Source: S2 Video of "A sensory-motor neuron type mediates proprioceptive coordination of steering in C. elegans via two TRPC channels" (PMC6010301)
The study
The authors ask which ion channels and neurons let the nematode C. elegans sense its own bending (proprioception) and use this in locomotion. They test mutants of candidate mechanosensitive channel genes, including the TRPC channel genes trp-1 and trp-2, and measure the shape and direction of the worms' sinusoidal paths.

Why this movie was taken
It shows the locomotion of a trp-1 (sy690) trp-2 (sy691) double mutant; both alleles are deletions, likely null. A separate movie shows a wild-type animal. The worm moves freely on an NGM agar plate coated with a lawn of E. coli OP50, on which worms leave visible tracks. According to the methods, well-fed young adult hermaphrodites were recorded under a Leica M205FA stereomicroscope. Single panel, with no fluorescent marker described. The label "trp-1 trp-2" appears in the last frame. The red clock reads 00:00:22 in the first usable frame and 00:00:45 in the last, taken as seconds. No scale bar is visible.

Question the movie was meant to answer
How does a worm lacking both trp-1 and trp-2 move over the lawn, and what path does it take?

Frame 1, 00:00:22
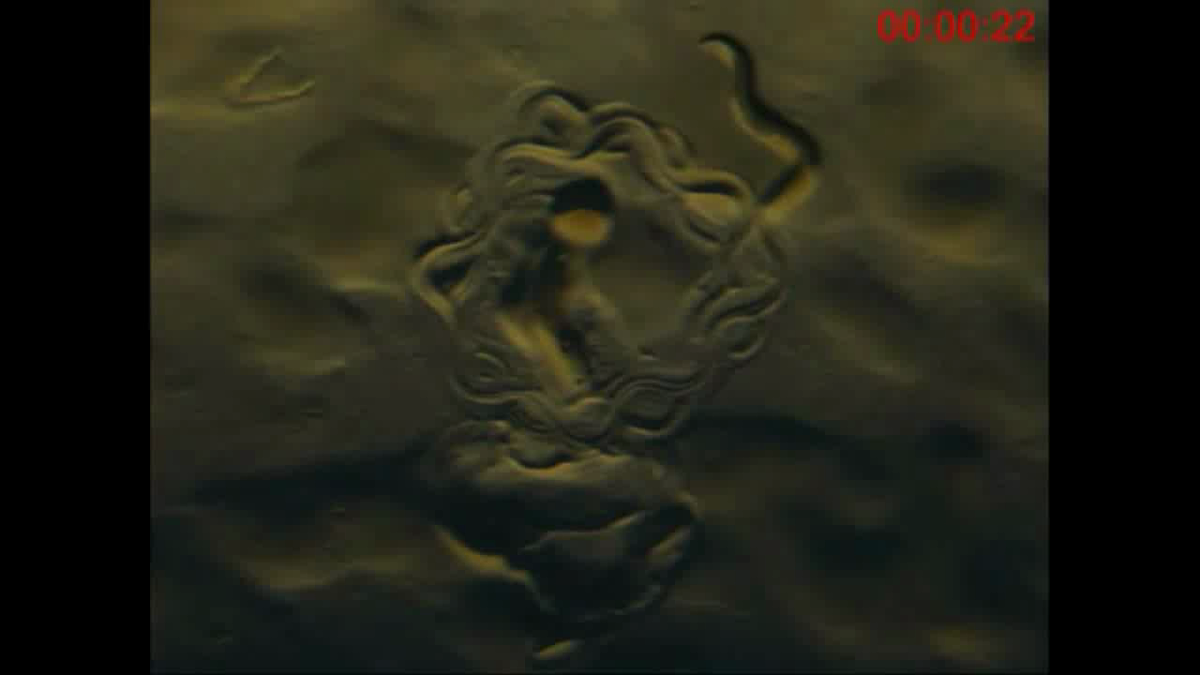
A C. elegans adult crawls on its side, so its undulations are dorsoventral bends. From other work, cholinergic motor neurons contract body-wall muscle on one side while GABAergic neurons relax the opposite side, and B-type motor neurons use sensed curvature to pass each bend from front to back in forward crawling (PMC8560089). TRP-1 and TRP-2 are TRPC-family cation channel subunits, candidates for turning bending into neuronal signals. Removing both tests whether such feedback sets the depth of bends and the dorsal-ventral balance. Because a worm steers within the same plane in which it undulates, a persistent bias toward one side should curve its whole path.

The mutant can still form deep alternating bends: its body is thrown into an S-shaped wave, with one end at the edge of a ring of older tracks. Those grooves are themselves wavy, and several run side by side around a largely untracked centre, so repeated undulatory crawling went around this loop before the frame. If this animal made them, its path was strongly curved, probably from unequal dorsal and ventral bending. However, the maker is not shown, and the disturbed, uneven lawn could also have guided the route. One still image reveals neither crawling direction nor which side is ventral.

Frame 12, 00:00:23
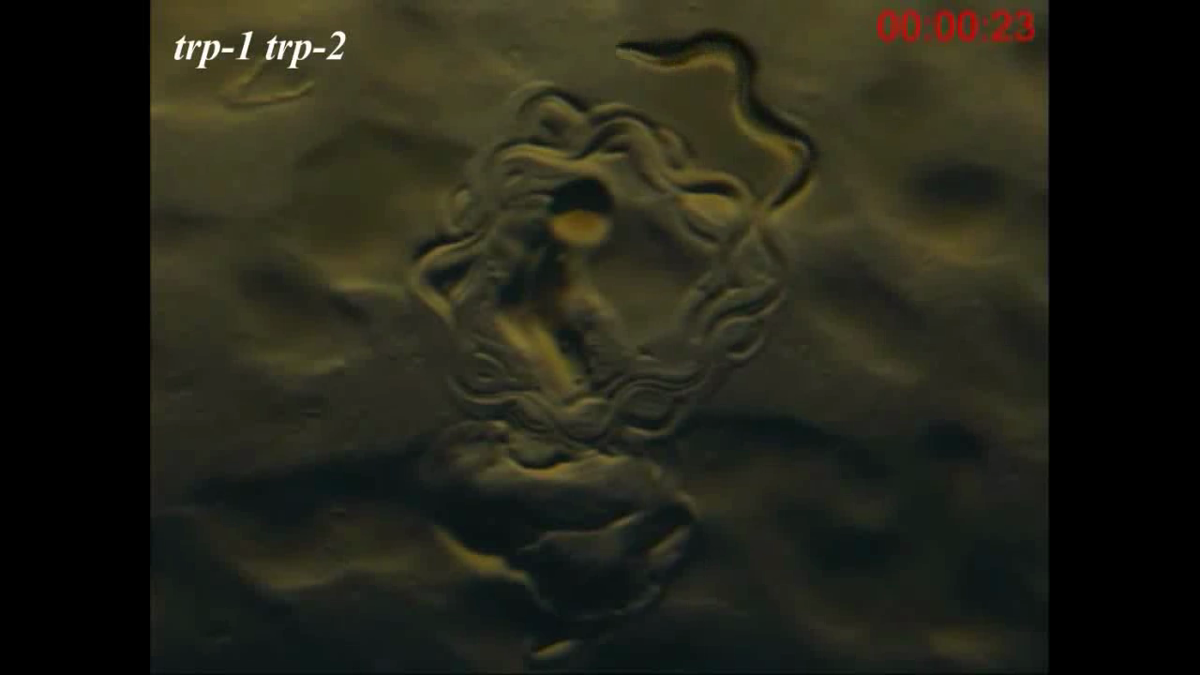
The mutant is crawling away from the ring with its far end leading, which is probably the head moving forward. That end extends onto fresh lawn and curls sharply toward the ring side, while the body behind it slides through nearly the same bends and the trailing end draws along a groove that joins the ring. Because the bends stay almost fixed on the agar, they must be travelling backward along the body. So wave propagation and thrust work without TRP-1 and TRP-2.

The side-to-side balance looks unequal. Two strong bends toward the ring side, each turning the body by about 120 degrees, flank an opposite bend of about 80. The heading swings round toward the ring, and the connected groove makes it likelier that this animal made at least some of the loops. Losing the channels may unbalance the curvature feedback that sets the depth of bends on the two sides, but this is less than a full cycle, so a deliberate head turn could also explain it. Which side is ventral remains unclear.

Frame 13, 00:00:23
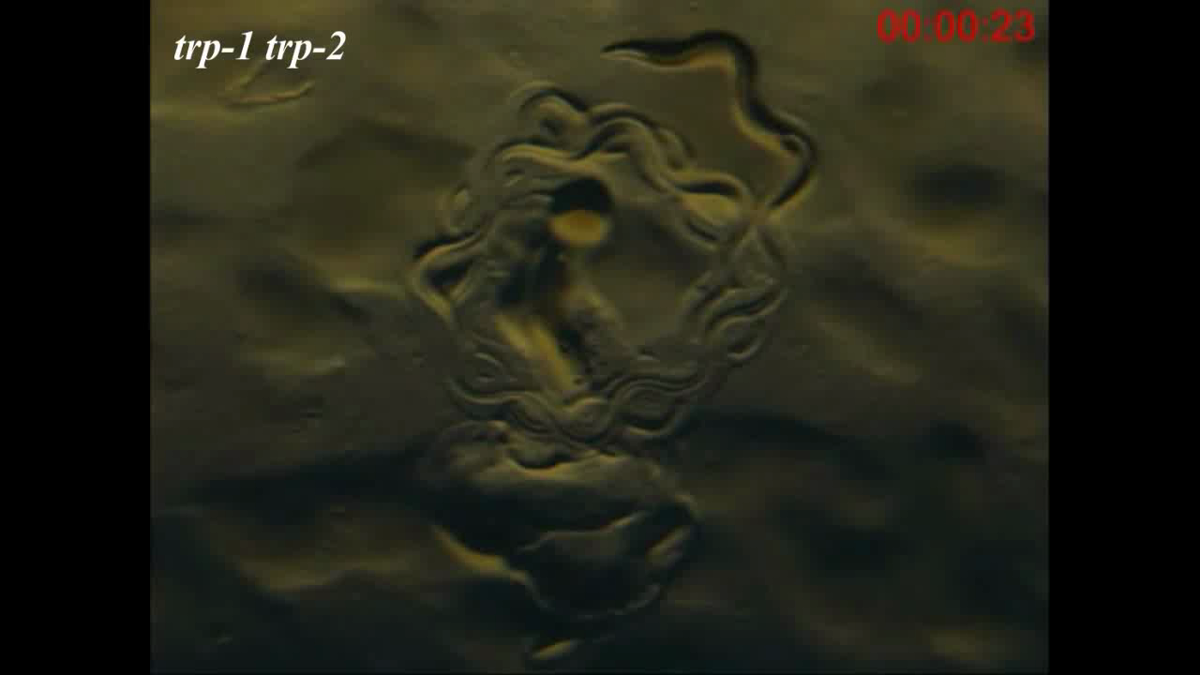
The mutant is still moving forward: its leading tip reaches slightly farther onto fresh lawn and tips a little toward the ring side, while the bends behind it hold nearly the same places on the agar. Only about a tenth of a second separates this view from the last, so the animal advances by only a small fraction of its body length.

Such a small, fast tip movement is more likely a nose flick than the start of a new body bend: only the narrow tip has turned, and the head and neck behind it are nearly straight. It does not yet show which way the head muscles will bend next. The same asymmetry persists, with deeper bends toward the ring side than away from it, but these are the same bends seen before, so they add no independent evidence of a bias. A lasting dorsal-ventral imbalance without TRP-1 and TRP-2 remains a guess. It would be supported if several new cycles keep turning the animal the same way.

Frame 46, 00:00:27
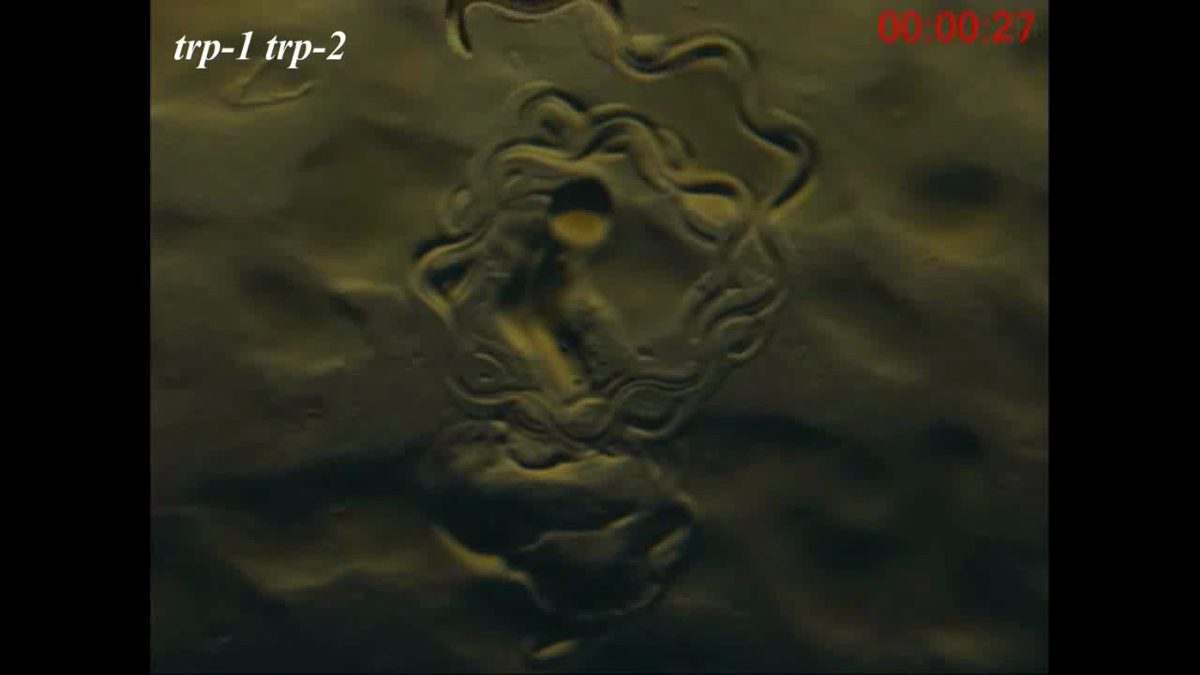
The mutant keeps driving itself forward with alternating bends, and its path now curves back around the ring. The leading end first swung away from the ring by almost as much as its previous ring-ward bend and left the field, so the ring-side tip movement at 00:00:23 was followed by a strong opposite bend. It then re-entered farther along, and its tip now points toward the ring. The animal advanced by roughly a body length in a little over three seconds, so motor neurons and muscle still generate and propagate bends without TRP-1 and TRP-2.

The body followed its head closely, leaving a deep, wavy groove like those of the ring, which strengthens the case that this animal made at least some of those loops. The fresh path turns in the same direction over another cycle, the added evidence needed for a lasting imbalance. Unbalanced curvature feedback could explain it, either by deepening bends on one side or by weakening those on the other; part of the turn is hidden, so these cannot yet be separated, and the ventral side remains unidentified.

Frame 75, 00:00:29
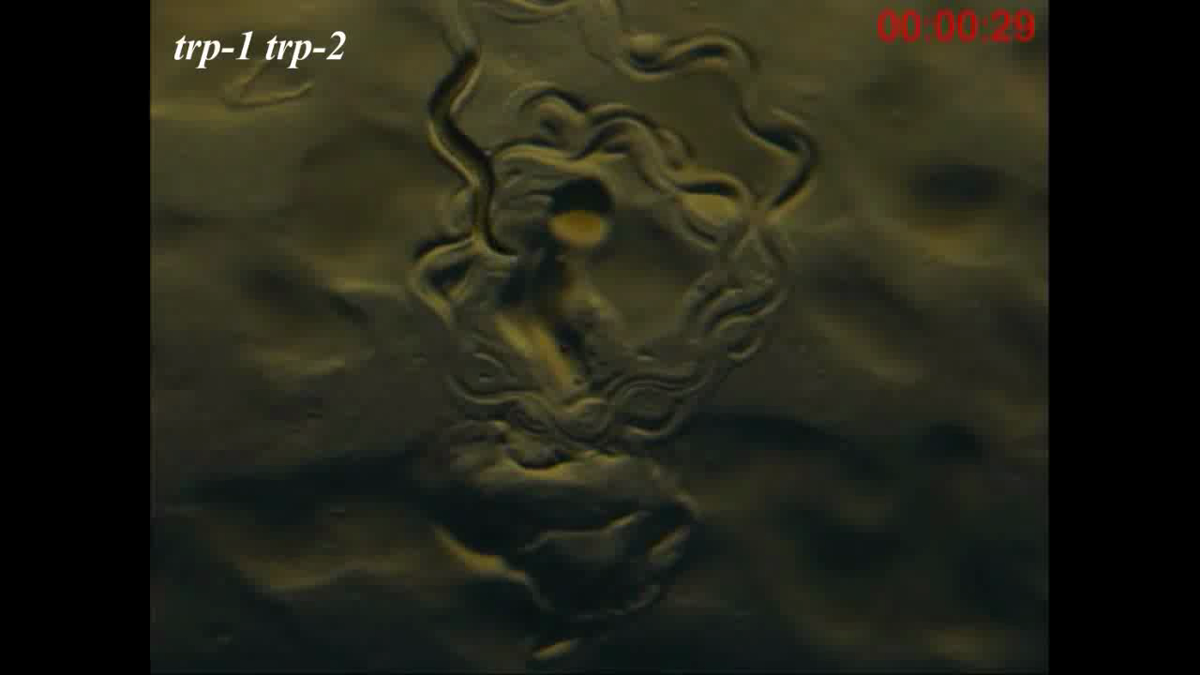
The mutant steers its path back into the ring, and the bias appears first at the head. Over about three seconds it crawls forward by most of a body length. Its head swings outward by about 45 degrees, turns back toward the ring by about 80, swings outward again by about 45, then curls ring-ward once more, while the rest of the body follows almost the same track. Each outward swing recovers only about half of a ring-ward bend. Wave propagation therefore still works, and the turn is probably set by unequal head and neck bends that the body then copies. From other work, SMD head motor neurons signal dorsal and ventral head bends to partner interneurons (PMC6325537), making them a plausible place for lost TRP-1/TRP-2 curvature feedback.

These fresh cycles extend the same-direction turn and strengthen the case for a lasting imbalance. The animal rejoins the ring but cuts across its edge and curls inward instead of following the outer groove, so simple groove guidance looks less likely. Local lawn cues remain possible, and the ventral side is still unidentified.

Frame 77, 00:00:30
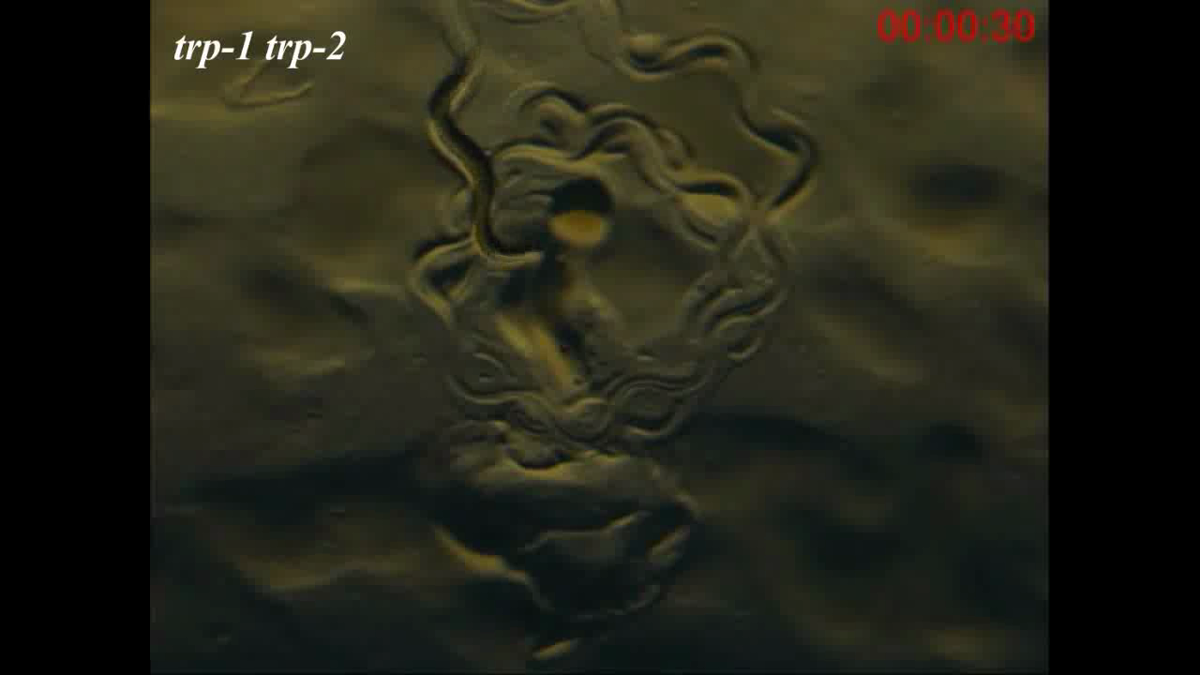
The mutant keeps its head turned into the ring as it crawls forward. Only about a fifth of a second has passed, and the tip has advanced by a small fraction of the body length, so that the head now lies nearly at right angles to the body segment behind it, its tip tilting slightly farther round. The bend's apex barely shifts on the agar while the body slides through it, so what began in the head is now passing into the neck. Bends farther back likewise keep their places, as expected if wave propagation is intact.

Head and neck muscles on the ring-facing side are probably still contracting. The interval is too short to say that they stay active unusually long: a right-angle turn is no deeper than the bends of about 105 degrees that the companion wild-type animal makes to each side. TRP-1 and TRP-2 could help set where such a bend stops, but this one does not test it. It is still the bend seen at 00:00:29, so it adds no new cycle. The next opposite swing will show how well the animal corrects it.

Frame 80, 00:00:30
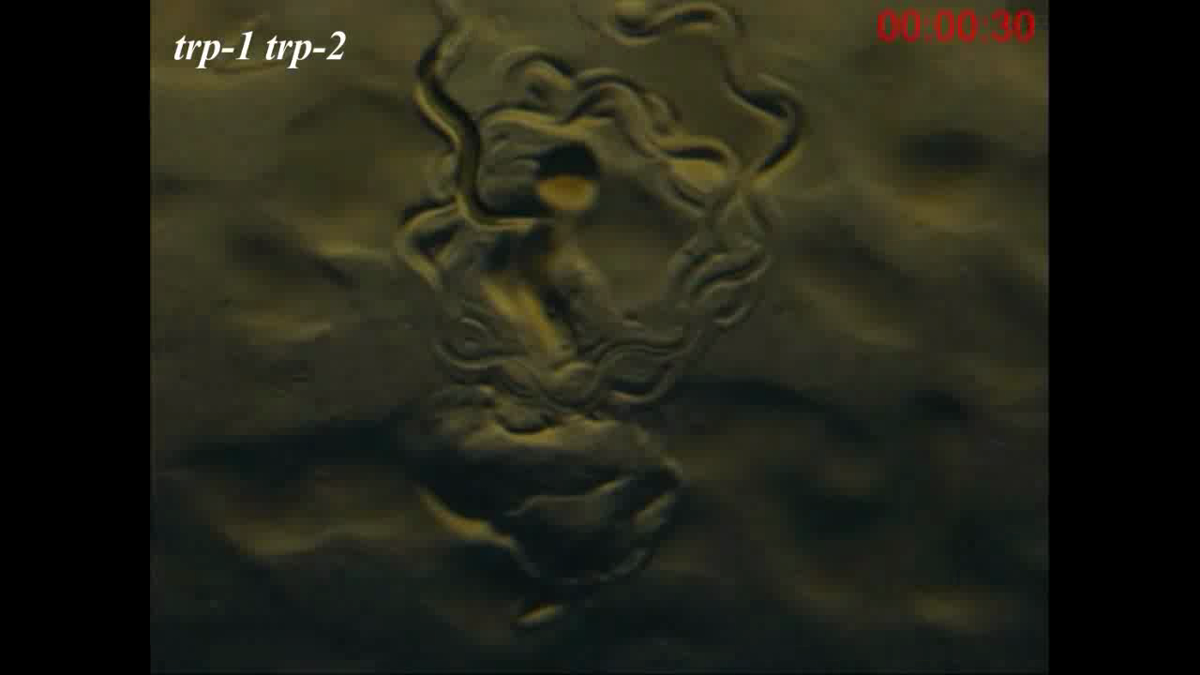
The mutant has stopped deepening its ring-ward head bend and is now carrying it back into the neck. In under a second the tip advances slightly into the ring and loses its small ring-ward tilt, so the head and the segment behind it lie nearly straight. The right-angle bend holds its place relative to the nearby tracks while the body slides through it; the shift of the whole scene is the plate or camera moving, not the worm.

The head muscles that made this curl are probably relaxing, perhaps as the opposite side begins to contract. Head bending can therefore still be ended without TRP-1 and TRP-2, by the head circuit's own rhythm or by other curvature sensors, so any missing feedback is more likely to alter the depth or timing of the bend than to abolish its stop signal. The tip has only straightened so far, with no clear opposite bend, so the animal's ability to correct the turn is still untested.

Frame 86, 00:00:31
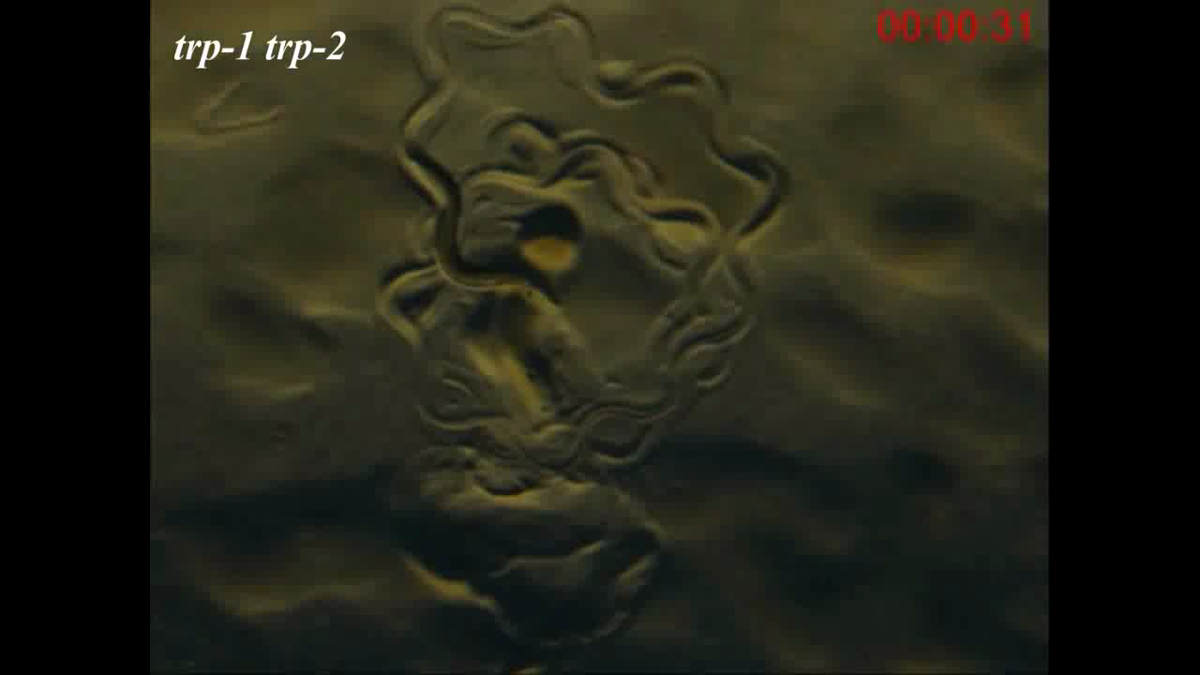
The mutant can still make the opposite head bend: its head now curls away from the turn that took it into the ring. In little more than half a second the tip advances by a small fraction of the body length and veers progressively off the heading set by the right-angle bend, which stays nearly fixed on the agar as the neck slides through it. Head muscles on the other side are probably now contracting, so the dorsal-ventral alternation survives without TRP-1 and TRP-2. So far this bend is shallower than the one before it, but it is still forming and cannot yet be scored as a failed correction.

Camera movement also brings into view the groove left outside the field earlier. It runs without a break from the far side of the ring round to the animal, with alternating bends but net curvature in one direction. This fills the gap noted at 00:00:27 and supports a lasting imbalance in bend strength rather than loss of one side's bends, though lawn cues remain possible.

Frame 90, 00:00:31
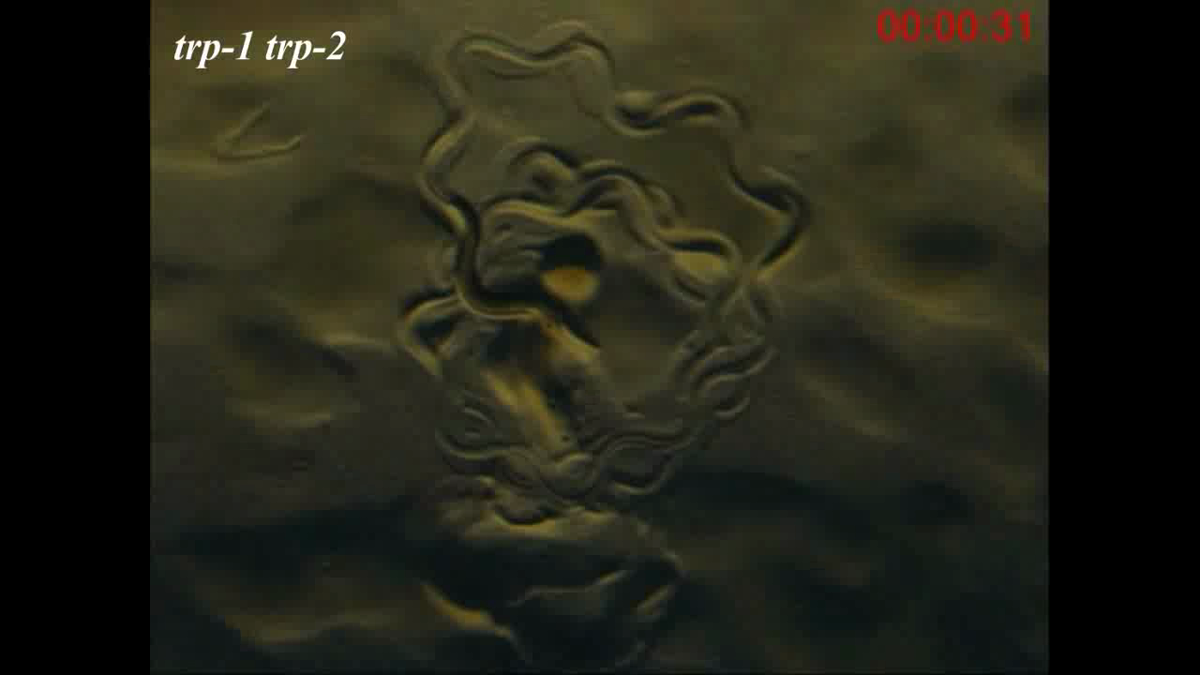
The mutant is extending its head into the ring interior, and the opposite head bend is no longer clearly deepening. In under a second the tip advances by a small fraction of the body length, on a nearly straight diagonal. The new bend and the right-angle bend behind it keep their places relative to nearby lawn features while the body slides through them. The head's change of heading is now being handed back to the neck, so propagation remains intact.

This opposite turn is still roughly half as large as the ring-ward one before it, leaving much of that turn uncorrected. Head muscles on the outer side are probably active more weakly or briefly than their partners, as expected if loss of TRP-1 and TRP-2 unbalances curvature feedback. However, the head could still resume the outward turn, and it lies beside a disturbed patch of lawn that may deflect it and partly hides its outline.

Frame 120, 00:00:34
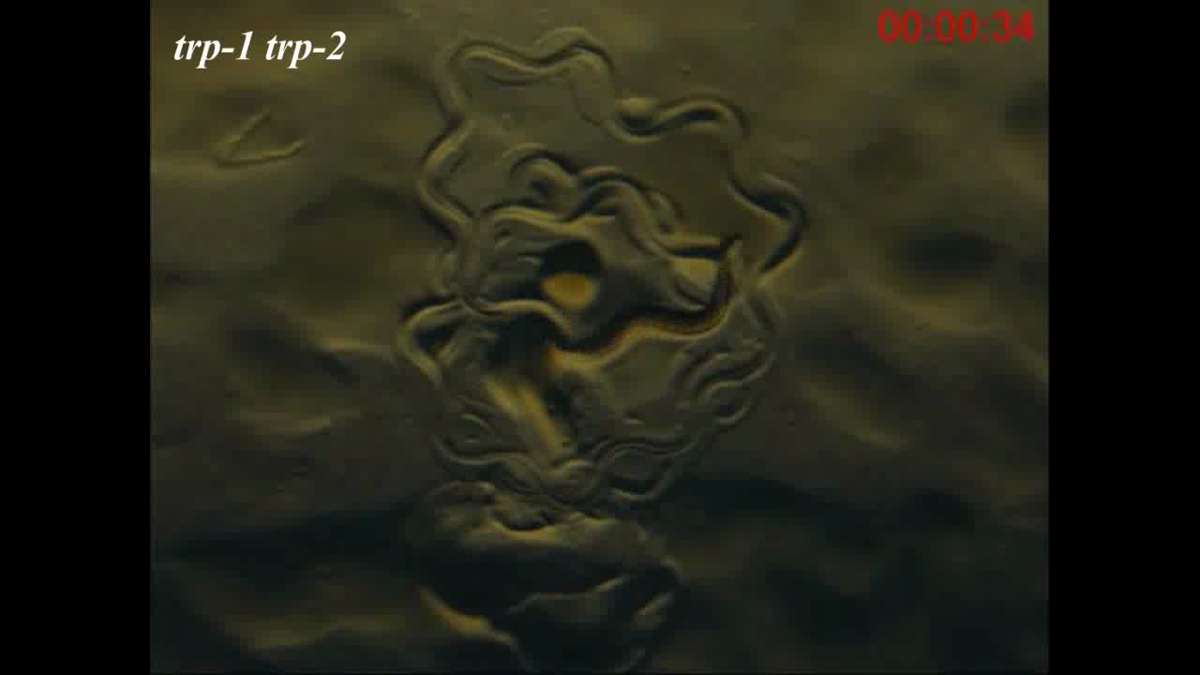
The mutant repeats the same unequal alternation through two more bends to the inner side of its turn, and its path closes into a loop. The outward head bend left open at 00:00:31 was not deepened: the head reversed into a turn of about 70 degrees toward the inner side, made a much weaker outward bend of only 20 to 35, then turned inward by nearly 80. The body followed through the same bends, advancing about three-quarters of a body length in three seconds, so propagation remains intact.

The head is now near where the fresh groove began, after circling in about twelve seconds. Each outward bend recovers only part of the preceding turn, so the errors add up. The companion wild-type animal bends by about 105 degrees to each side, so here the inner bends are not exaggerated; it is the outward ones that are strikingly weak. That fits unbalanced curvature feedback without TRP-1 and TRP-2, probably in head motor circuits, with too little drive to the outer side.

The first of these turns crossed largely untracked lawn, and the tip now crosses an older groove, so track guidance is less likely. The ventral side is still unidentified.

